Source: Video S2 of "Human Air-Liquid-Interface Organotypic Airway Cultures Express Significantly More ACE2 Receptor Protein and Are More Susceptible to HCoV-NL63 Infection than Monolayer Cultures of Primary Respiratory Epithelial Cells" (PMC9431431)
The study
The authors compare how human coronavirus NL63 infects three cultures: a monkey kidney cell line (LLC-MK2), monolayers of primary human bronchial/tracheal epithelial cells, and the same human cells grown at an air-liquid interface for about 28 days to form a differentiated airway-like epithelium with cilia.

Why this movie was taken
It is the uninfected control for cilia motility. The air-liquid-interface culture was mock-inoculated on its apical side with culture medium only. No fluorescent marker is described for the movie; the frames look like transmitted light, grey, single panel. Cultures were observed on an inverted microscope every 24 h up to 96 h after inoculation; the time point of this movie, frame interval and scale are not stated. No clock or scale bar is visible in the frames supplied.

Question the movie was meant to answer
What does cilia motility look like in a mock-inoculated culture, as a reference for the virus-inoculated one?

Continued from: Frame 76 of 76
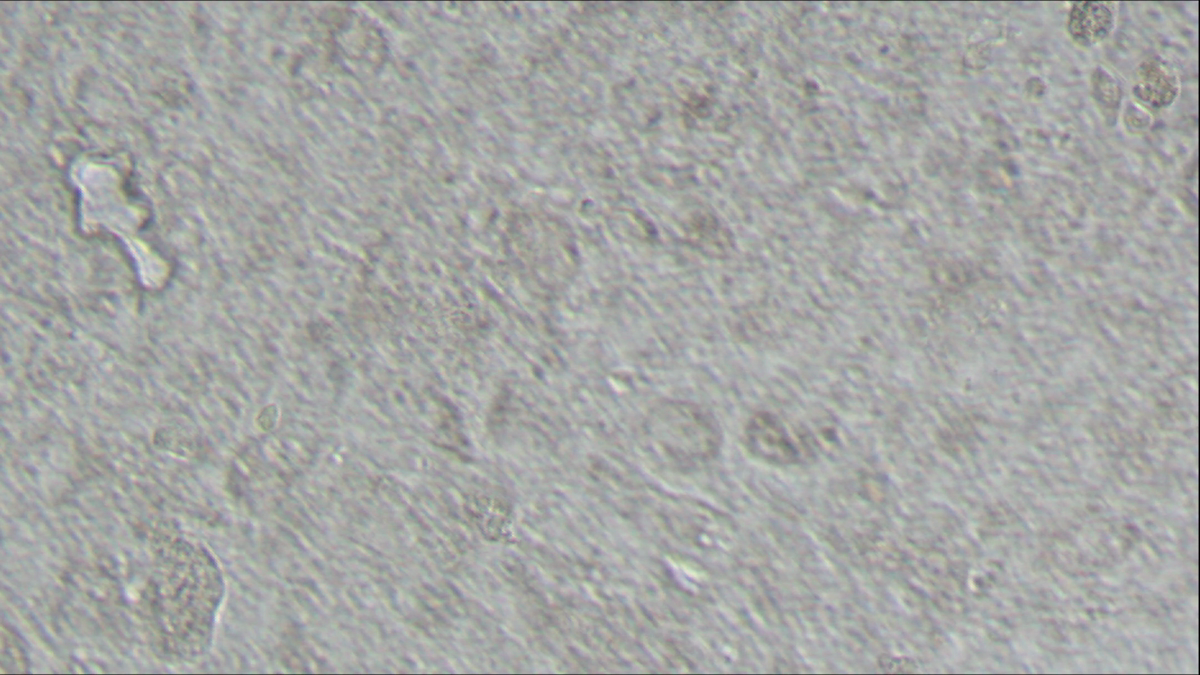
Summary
In a differentiated airway epithelium, basal cells renew the sheet, secretory cells supply mucus, and ciliated cells move it. Dynein in each cilium bends the shaft, and hydrodynamic coupling between neighbours can organise the strokes into waves. Here, the mock-inoculated sheet stayed intact from frame 1 to frame 76, while cilia beat in about twenty islands, some as small as one cell, that together cover roughly 8% of the field. Inside these islands, which include the speckled patch, the fine texture repeatedly reversed and returned, changing mostly two to four times as much from image to image as the still sheet around it. Activity lasted from beginning to end. The islands kept different rhythms: a lone cell-sized patch repeated every six to seven frames, and a patch beyond the clustered granular body about every twelve (frames 11, 21, 33, 46, 58 and 70). The large granular cell, paired dark features, clustered granular body and lobed patch held their places, so there was no visible cell migration, detachment or bulk transport. The only drift was very small: a small round body near the rounded granular cells slid by about a tenth of its width.

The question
The movie answers the question in kind but not in rate. Cilia in this uninfected culture are motile, in separate islands that are out of step with one another; the reference is patchy beating on a stable sheet. Single shafts, stroke direction and waves within an island are not resolved, and no wave crosses between islands. The file repeats about a quarter of its frames and its true frame rate is unknown, so cycles cannot be given per second, and fast beats may appear slowed. The companion movie of the virus-inoculated culture also shows beating islands, on roughly 6% of its field by the same measure. One field each, at unstated times, cannot show whether that difference matters.

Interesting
1. Beating is patchy. In human bronchial cultures from control donors, beating cilia covered on average 16% of the surface, with a range from 0 to 70% across all donors (PMC5799192), so this field lies at the sparse end. It could mean that few cells are ciliated or that some cilia are out of focus. I am confident of the patchiness, less so of its cause. Acetylated tubulin staining of the same field, matched to high-speed recordings at several focal planes, would test it.

2. Neighbouring islands keep different rhythms and nothing visible is transported. Sparse cilia may be too far apart to couple through the fluid; in the same study, beads on sparsely ciliated cultures did not move appreciably until more ciliated cells had formed. I am confident that the rhythms differ, but the apparent rates could be distorted by the sampling. High-speed imaging with tracer beads would measure true rates and local flow.

3. The bright lobed patch keeps its outline throughout and lies outside the beating islands. It could be a gap in the sheet or trapped fluid or mucus. I am confident that it is stable, but not what it is. Staining for junctions and mucins, with a tracer permeability assay, would distinguish these, and hours of imaging would show any repair.

